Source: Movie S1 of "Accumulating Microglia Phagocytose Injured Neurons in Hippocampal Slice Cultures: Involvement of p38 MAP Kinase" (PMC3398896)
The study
The authors injure neurons in organotypic hippocampal slices (300 µm thick when cut, from 6- to 7-day-old mice) with NMDA (50 µM for 3 h, after 10–11 days in culture), and examine how the slice's own microglia behave afterwards.

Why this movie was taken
It follows individual microglia over time in a living NMDA-treated slice from Iba1-EGFP transgenic mice. Microglia express EGFP (green). Propidium iodide in the medium marks injured cells (red), which the authors found to be mostly neurons. The single field is around the pyramidal cell layer. Inverted fluorescence microscope, 20× objective, 37°C; one image set every 20 min for 60 h, starting on day 3 after NMDA (181 frames). No clock or scale bar is visible in the two frames checked, and no untreated slice is shown alongside.

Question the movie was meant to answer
Do the positions of microglia change relative to the injured cells during this period, and if so, how?

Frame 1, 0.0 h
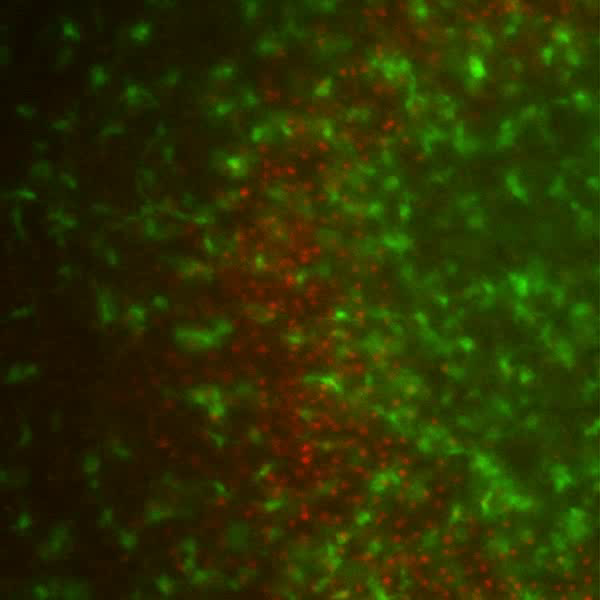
The pyramidal cell layer of this hippocampal slice has already been injured, and its resident microglia are spread through and around the damage rather than gathered on it. NMDA overdrives glutamate receptors, flooding neurons with calcium until many die. Propidium iodide then enters through their failed membranes and binds nucleic acid, so the small, closely packed dots forming a curved band are probably mostly pyramidal neuron nuclei.

Microglia, reported by Iba1-EGFP, normally survey the tissue with fine, mobile branches. From other work, nucleotides and other signals from dying neurons can draw in their processes or whole cells, and exposed "eat-me" lipids trigger engulfment. With no blood supply, the slice must respond using its own microglia and their progeny.

Three days after NMDA, some microglia lie within the injured band, but many occupy the neuropil on both sides, more densely on its concave side. Many look stout or elongated with few visible branches, which suggests activation, although blur from the thick slice could hide fine processes. This uneven distribution may reflect anatomy or an earlier response; one frame cannot tell. The movie will test whether these cells move toward the injured neurons, away from them, or stay in place.

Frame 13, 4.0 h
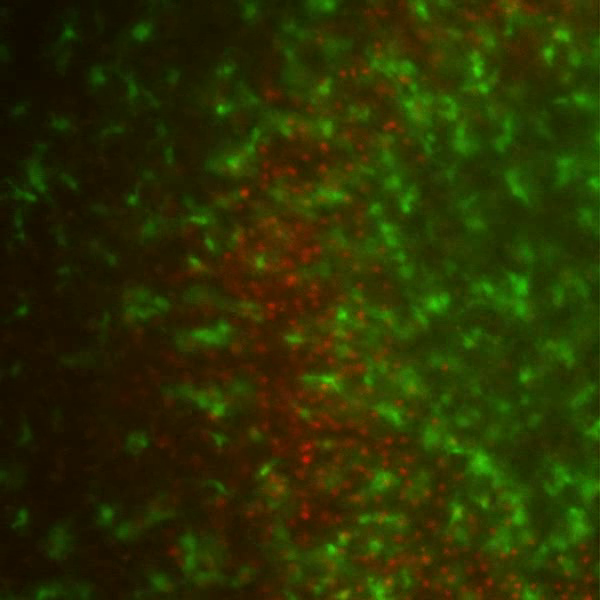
The microglia are actively crawling and reshaping, but over these four hours they make no clear collective move toward or away from the injured neurons. Most propidium iodide-positive nuclei keep their positions, so the tissue itself has barely shifted and the microglial changes reflect real motility, although cells passing in and out of focus could mimic some arrivals and losses.

The behaviour differs from cell to cell. Several microglia in and beside the injured band stay put while changing outline, whereas others appear or vanish nearby within an hour or two. Along the band's concave border, a group briefly curls into a loop, then loosens. On the upper concave side, one bright, rounded microglial body elongates at about 1.0 h and becomes two neighbouring bodies by 1.7 h, probably a division. The local remodelling requires actin-driven protrusion and retraction, and probably reflects cells sampling debris and short-range cues rather than following one strong gradient. The persistence of most labelled nuclei indicates no widespread clearance yet; individual engulfment cannot be resolved here.

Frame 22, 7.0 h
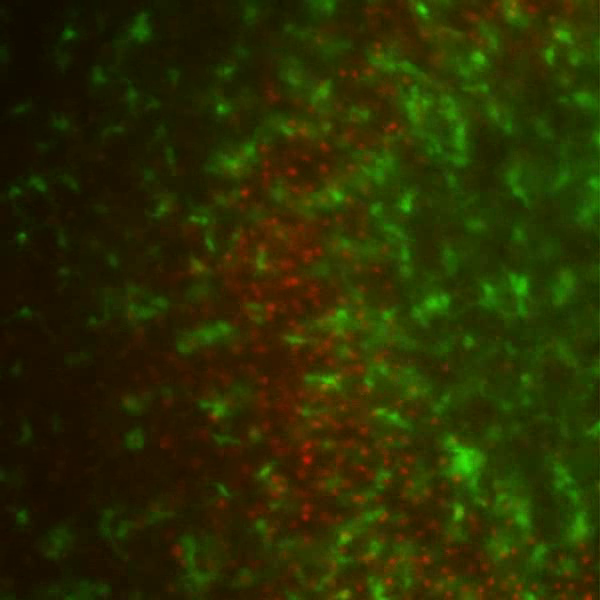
Microglia along the band's concave border are now gathering locally, although the population as a whole still shows no common direction toward the injured neurons. A loose string of Iba1-EGFP cells beside the labelled nuclei draws together from about 5.3 h and forms a compact, bright clump by 6.7 h that persists at 7.0 h. Farther along the same border, other microglia line up into an elongated loop, and the nearby neuropil holds fewer distinct cells, as if some had been recruited from it. Loss of focus could account for part of that thinning.

Tight clumping suggests a short-range attractant, probably nucleotides or chemokines from a debris-rich spot, perhaps reinforced by signals from the microglia themselves. Fusion, division and cells rising into focus remain possible. Across the band, many microglia reshape in place. Most propidium iodide-positive nuclei persist, so the clump has brought no visible clearance.

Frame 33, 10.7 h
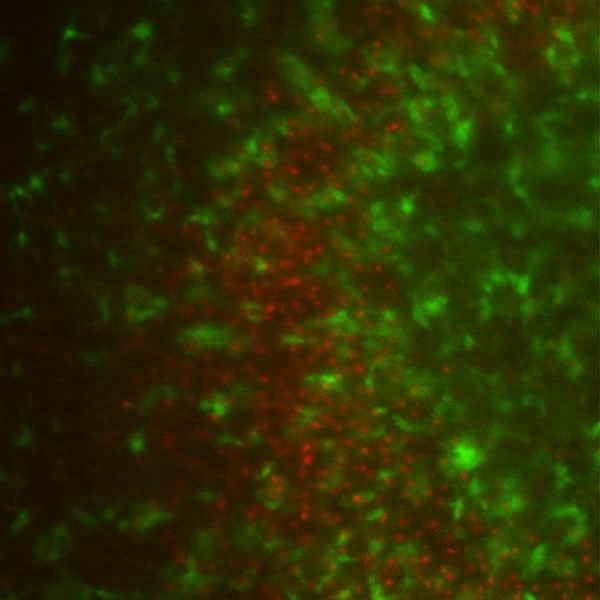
Microglia on the concave side keep forming local groupings, some lasting and others not, but the population still does not converge on the injured neurons. The clump beside the band stays in place for the whole interval and becomes rounder by 10.7 h as its irregular arms shorten. That persistence argues against a brief crossing of cells and favours sustained adhesion or a lasting local cue.

The elongated loop farther along the border behaves differently: from about 8.7 h its outline breaks up, leaving separate patches by 10.7 h. Deeper in the neuropil, two neighbouring microglial groups become linked in an arch by 10.0 h, and it is still there at 10.7 h. These cells may be extending around an unlabelled object, such as debris or a vessel remnant, since no distinct propidium iodide-positive nucleus is visible inside. Chance alignment at different depths is also possible.

Most labelled nuclei persist, so these rearrangements have still not produced visible clearance.

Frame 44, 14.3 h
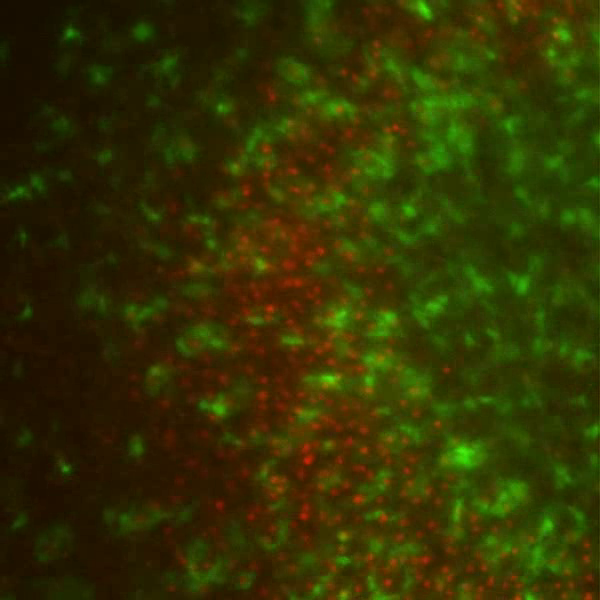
Microglia are trading contacts locally, with some groupings dissolving while others persist or broaden, and there is still no shared movement toward the injured neurons. The arch deep in the concave-side neuropil loses its link between 11.3 and 12.0 h, leaving two compact groups. One then stretches out while the other keeps its place, so the earlier idea that they surrounded an object is weakened in favour of transient contact or chance overlap.

The clump beside the band is still there at 14.3 h, though less compact. Farther along that border, separate microglia blend into a broader patch, probably by crowding and spreading, although defocus could exaggerate the merging. On the convex side, one small cell present by 12.0 h lies farther from the band by 14.3 h, opposite to attraction.

Most propidium iodide-positive nuclei remain. Different cells are probably following separate short-range cues, contacts and adhesions rather than one tissue-wide gradient.

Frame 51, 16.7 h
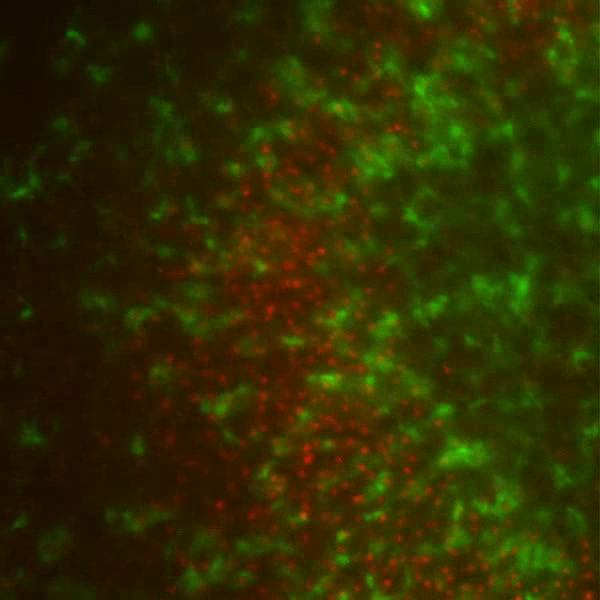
Microglial clustering is now strengthening at two adjacent spots in the concave-side neuropil, away from the labelled nuclei, so these cells are still not converging on the injured neurons. The two groups left when the arch broke hold their positions until about 16.0 h, then broaden quickly, and the outer one stretches out by 16.7 h. Fewer distinct cells remain around them, consistent with recruitment from nearby, although spreading or cells entering focus could contribute. Their regrowth supports a lasting local cue or adhesion over the chance overlap I favoured earlier.

Elsewhere, contacts are being reshaped. At the band's concave border, small separate microglia link into a hooked, branched form from about 16.0 h, while the older clump flattens and lengthens without dispersing. On the convex flank, a rounded microglial loop has given way to an elongated streak. The small cell farther out, which stays recognisable from image to image, keeps crawling away from the band and reaches another far-out microglial cell by about 16.3 h. A neighbouring cell's signal can therefore compete with whatever the injured neurons release.

Most propidium iodide-positive nuclei persist, so clustering remains uncoupled from visible clearance.

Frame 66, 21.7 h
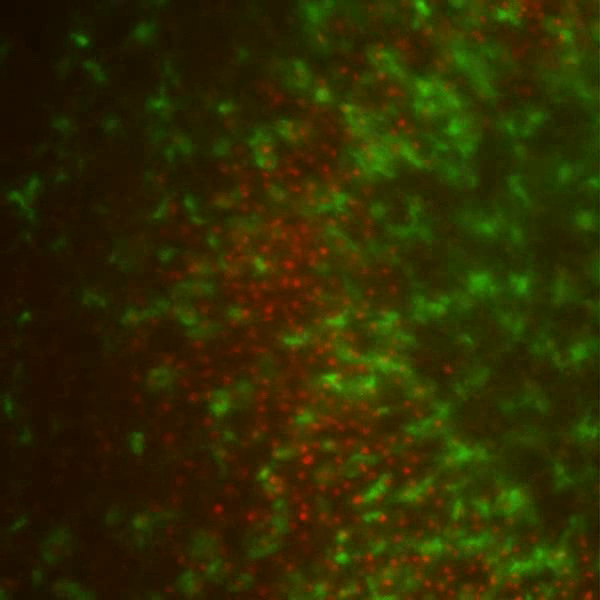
Microglia are reshaping and sorting into local patterns along the concave side, still without a clear shared advance on the injured neurons, although a slow drift in their favour is measurable: the layer's share of the field's Iba1-EGFP-bright area has risen from about 46% in the first hours to 51%, mostly because the convex flank has thinned. The two deep groups whose growth I described last time nearly join by 17.3-18.3 h, then draw back into separate compact clumps by about 20 h. Their broadening therefore looks more like reversible spreading than steady recruitment, while their fixed positions still favour adhesion or a lasting local cue. Between them and the upper border, another patch emerges from about 18.3 h and persists.

In the lower part of the band and along its concave edge, many microglia have become elongated streaks lying roughly across the band by 20.7-21.7 h. They may be crawling along degenerating dendrites or glial fibres, which would guide movement without setting its direction. One convex-side microglial cell or small group instead pulls in its extension and becomes compact.

Most propidium iodide-positive nuclei remain in place, including those among the elongated cells, so closer association has not yet led to visible clearance.

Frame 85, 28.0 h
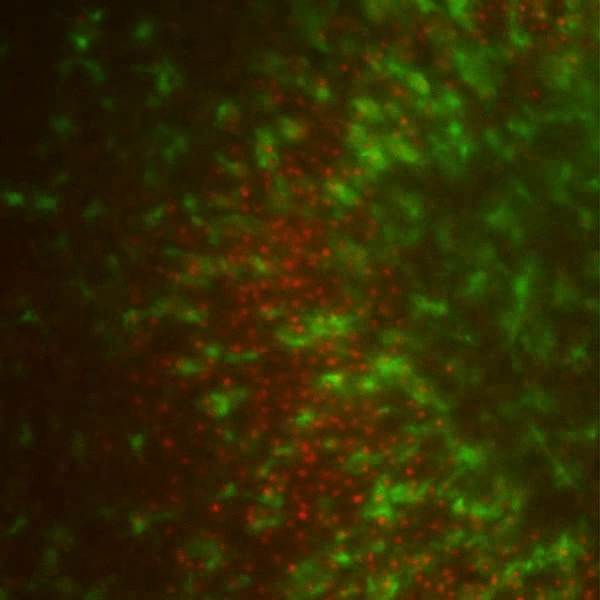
Microglia next to the injured neurons are becoming more prominent while those deep in the concave-side neuropil thin out, so the slow shift toward the damage is now plainer: the layer holds about 54-55% of the Iba1-EGFP-bright area, up from about 51% at 21.7 h. Along the upper border, a diffuse microglial patch resolves from about 24.7 h into stout, separate cells overlapping propidium iodide-positive nuclei. In the lower band, several streak-like microglia give way to broader groups among the nuclei by 28.0 h. I cannot trace cells from the neuropil into these groups, so spreading, rising EGFP or a focus change could contribute.

The paired deep groups now diverge: the inner one loosens and fades from about 22.7 h, while the outer stays compact until 27.0 h, then stretches. Adhesion or a lasting cue therefore did not hold both. On the far convex side, a branched microglial form becomes two compact bodies at about 26-27 h, through division or separation of touching cells.

Most labelled nuclei persist. The border microglia are probably contacting dead neurons, but engulfment is not resolved.

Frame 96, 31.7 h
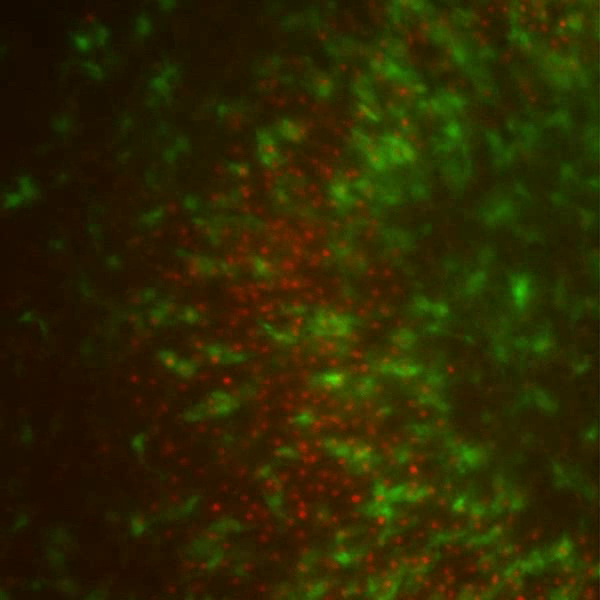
Microglia continue to occupy the concave border of the injured layer, with modest further evidence of a shift toward it. A faint microglial patch in the adjoining neuropil shifts bandward from about 30 h and merges with the upper border group by 31.7 h, leaving darker tissue behind. This could be one or more cells crawling in, though the border cells may also be spreading outward or out-of-focus cells overlapping.

Deeper in the neuropil, the outer group reverses its stretch, compacting by about 30.0 h and staying put. Its cells probably retracted their protrusions but kept their adhesions, so not every microglial cell is heading for the neurons. On the far convex side, the two bodies that separated earlier come together again by 30.3 h, which favours reversible contact over the division I considered. Nearer the band, a rounded microglial form draws out into a streak by 31.0 h.

Most propidium iodide-positive nuclei remain, including those overlapped by microglia, so contact has not yet produced visible clearance.

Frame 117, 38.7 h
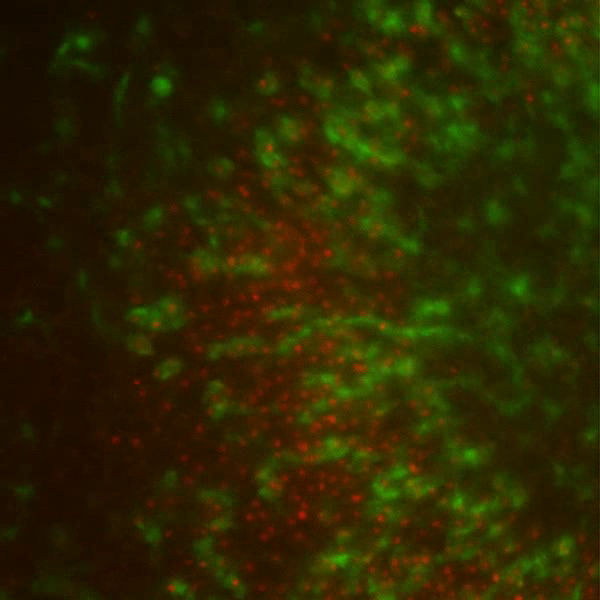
Microglia are now associating more closely with the injured neurons, but mostly by changing shape and contact: the layer's share of Iba1-EGFP-bright area stays near 54%. At the upper concave border, a broad patch resolves into streaks that by 35.3 h reach obliquely among the propidium iodide-positive nuclei, while tissue just behind it darkens. Lower down, a strand spans the border by about 36.3 h and persists. It is probably several microglia in line, which supports my earlier idea of crawling along dendrites or glial fibres.

The clearest single journey is on the convex side. One microglial cell leaves its neighbour at about 36.0 h and crawls to the band's edge by 38.3 h, covering about a third of the layer's width. This is direct evidence that a distant cell can migrate to the damage.

Several microglia within and at the convex edge of the band have become rounded, with labelled nuclei in their outlines by 38.7 h. This could be wrapping or engulfment, but overlap in depth would look similar. Most nuclei persist, so clearance remains limited.

The deep outer group dims and shrinks in place, through spreading, dispersal or loss of focus. Farther out on the convex side, a branched microglial form becomes a bright sphere by 38.7 h, perhaps rounding for division, activation or death.

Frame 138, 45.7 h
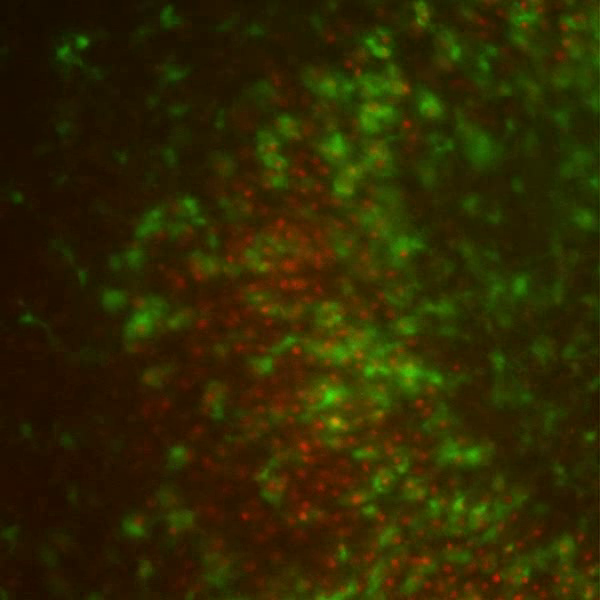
Microglia now crowd in and beside the injured layer, chiefly by regrouping, since the layer's share of Iba1-EGFP-bright area is still about 54%. The border strand breaks up after 42.0 h, and by 43.3 h a crowded microglial group lies among the nearby propidium iodide-positive nuclei, persisting to 45.7 h. Upper-border streaks give way to stout, rounded cells, perhaps crawlers that have adhered to dead neurons. A focus change near 43 h may exaggerate these changes.

The convex flank does supply cells. At least two microglia crawl in from the convex neuropil between about 41.7 and 44.7 h and join an arc forming on the layer's edge. The convex-side sphere becomes two-lobed at 39.0 h and two separating bodies by 41.3 h, so it was probably rounding for division. In other NMDA-injured slices, microglial proliferation peaks about a day after injury (PMC3430572), so this would be a late one.

Inside the layer, microglia close around one labelled nucleus from about 42.7 h. Its signal falls by more than half by 45.7 h while a neighbour stays bright, a good candidate for engulfment, though depth could mislead. A second strong overlap, within the crowd by 43.3 h, is less clear. Most labelled nuclei persist.

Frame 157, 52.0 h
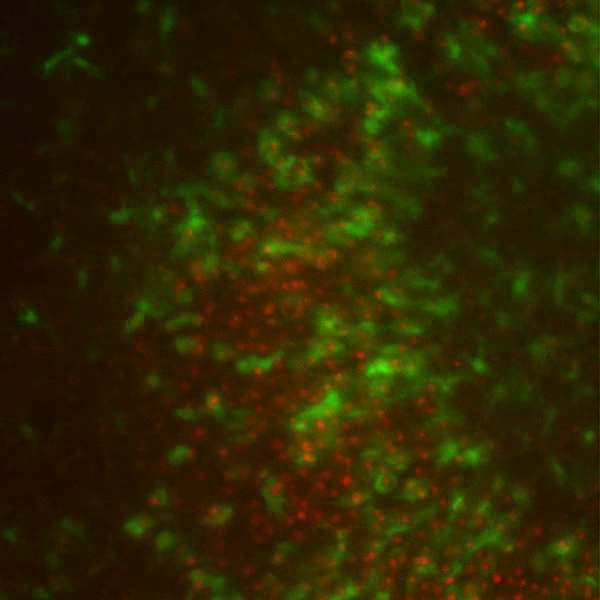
Microglia are pressing further into the injured layer, now filling part of its concave side that held few distinct cells at 45.7 h. A diffuse group there strengthens from 48.7 h and is stout and bright among propidium iodide-positive nuclei by 51-52 h, while the adjoining neuropil darkens. Just below, streaks lying across the border extend toward the nuclei, consistent with crawling along dendrites or glial fibres. The labelled nuclei stay put, so tissue drift is unlikely, but I cannot trace single cells across this border, and spreading or brighter EGFP could add to the effect.

On the convex edge, the microglial arc opens into a branched cluster with radiating arms, and compact cells below it become oblique streaks, so these contacts remain dynamic.

By 52.0 h, an upper microglial form curls around several labelled nuclei, possibly wrapping them. The nucleus that microglia had closed around disappears by about 46.3 h while its neighbour stays bright, which favours engulfment and breakdown over a general loss of focus. The second overlap fades by about 48.7-50 h as a bright, elongated microglial body forms there; digestion, displacement or changed stacking could explain this. Most nuclei persist, so clearance still lags behind contact.

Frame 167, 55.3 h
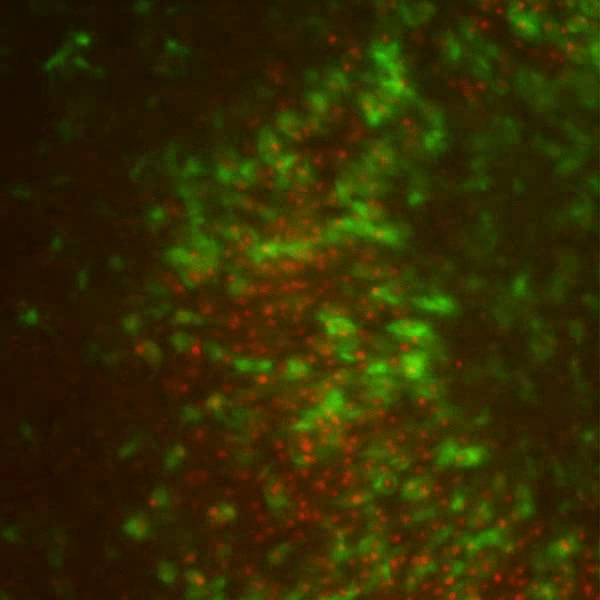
Microglia are consolidating within and beside the injured layer while still gaining on it slightly. An elongated microglial body inside the band links with the upper-border group from about 52.7 h, and by 53.7 h they form a strand across the layer that persists. The border end lengthens outward, toward the neuropil, so contact and spreading contribute here as well as inward crawling. Its orientation again suggests guidance by dendrites or glial fibres.

Lower on the concave border, one compact microglial cell in the adjoining neuropil can be followed from 52.3 h as it crawls to the border and merges with the streaks by 53.7 h, so the concave side supplies cells too. Nearby, streaks shorten and thicken while a rounded body brightens by 54.3 h as its inner neighbour dims. A compact group farther in overlaps several propidium iodide-positive nuclei by 55.3 h. These cells have probably retracted protrusions and adhered to dead neurons. On the convex edge, the radiating cluster gives way to a broad patch over nuclei just along the layer, through crawling or spreading.

Microglia remain sparse in part of the layer's centre, where many labelled nuclei persist. Contact is therefore uneven, and clearance still unproven.

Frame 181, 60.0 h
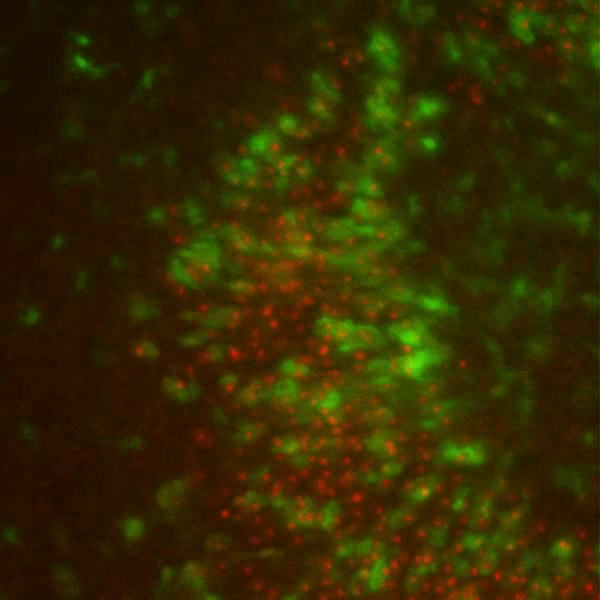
Microglia now hold positions within and along the injured layer, exchanging contacts more than advancing as a front. The strand across it comes apart: its two ends separate by about 57 h, and by 60.0 h the inner body fades as the border end spreads into finer streaks among labelled nuclei. It was therefore probably a temporary alignment of cells. At the upper border, an extended microglial arm breaks into compact bodies by 57.0-57.7 h, leaving a row of rounded cells.

On the convex edge, the broad patch becomes ring-like around several propidium iodide-positive nuclei from about 58.3 h, probably wrapping them, though stacking could look similar. More microglia appear among nuclei in the lower layer, while its centre remains sparse and some far convex cells stay outside.

Over 60 h, microglia shifted unevenly toward the damage, the layer's share of Iba1-EGFP-bright area rising from about 46% to 60%, probably through local cues and adhesion. The number of distinguishable labelled nuclei is only about a fifth lower than at the start, so association is better supported than clearance; without an untreated slice, NMDA's role remains untested here.

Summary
NMDA overexcites hippocampal neurons and kills many, and propidium iodide marks their permeable nuclei. With no blood supply, the slice answers with its own microglia, which crawl, extend processes, adhere and probably sometimes divide. At 0 h, Iba1-EGFP microglia were scattered through the injured pyramidal layer and the neuropil on both sides, densest on the concave side. Until about 22 h most reshaped and exchanged contacts, forming local clumps such as the one at the concave border from 6.7 h, while the flanks slowly thinned. By 28 h the layer held about 54% of the EGFP-bright area, up from 46%. From about 30 to 46 h that share barely changed as cells regrouped into streaks, then stout or rounded forms, while a few crawled in from the convex side. It rose again to about 60% after 48 h, leaving microglia within and along the layer, some ringing labelled nuclei. Most labelled nuclei persisted, so contact is well supported; engulfment is likely for one followed nucleus, and widespread clearance is unproven.

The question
Yes: the microglial population shifted from a scattered arrangement toward the injured cells, slowly and unevenly, in two phases. The first ran from the opening hours to about 28 h, too gradually to show as convergence at 10.7 h; the second began at about 48 h. Individual migration is visible: one microglial cell crosses the convex neuropil to the layer between 36.0 and 38.3 h, others join the convex arc by 44.7 h, and one reaches the concave border by 53.7 h. Traffic is not all inward, since another crawls away at 12-16 h. The labelled nuclei move by well under a tenth of the layer's width, outward on the concave side, so drift does not explain the shift. Migration is not the whole account: EGFP-bright area grew by about a fifth in the layer but fell by about a third on the flanks, so dimming, local death, spreading, division or focus must contribute, and most cells in the crowded layer could not be traced. Without an untreated slice, the movie cannot show that NMDA injury caused the shift.

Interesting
1. Microglia clustered away from most labelled nuclei early on, then several clusters loosened. Unlabelled debris or microglial signals may have held them first. The clustering is fairly sure, its cause a guess. Confocal imaging with debris and nucleotide reporters, with and without P2Y12 blockade, would test this.

2. Many microglia became streaks lying across the layer, from about 21 h and again at 60 h. Degenerating dendrites or glial fibres may guide them. The alignment is fairly sure, the guidance a guess. Co-imaging labelled dendrites and astrocytes, then measuring cell tracks against fibre angle, would test it.

3. Microglia closed around one labelled nucleus at about 42.7 h, and it vanished by 46.3 h while its neighbour stayed bright, yet most nuclei persisted despite contact. Engulfment is fairly likely there; why it is rare is a guess, perhaps slow digestion or too few cells. Three-dimensional two-photon imaging with lysosomal markers, and blocking phosphatidylserine recognition, would test this.

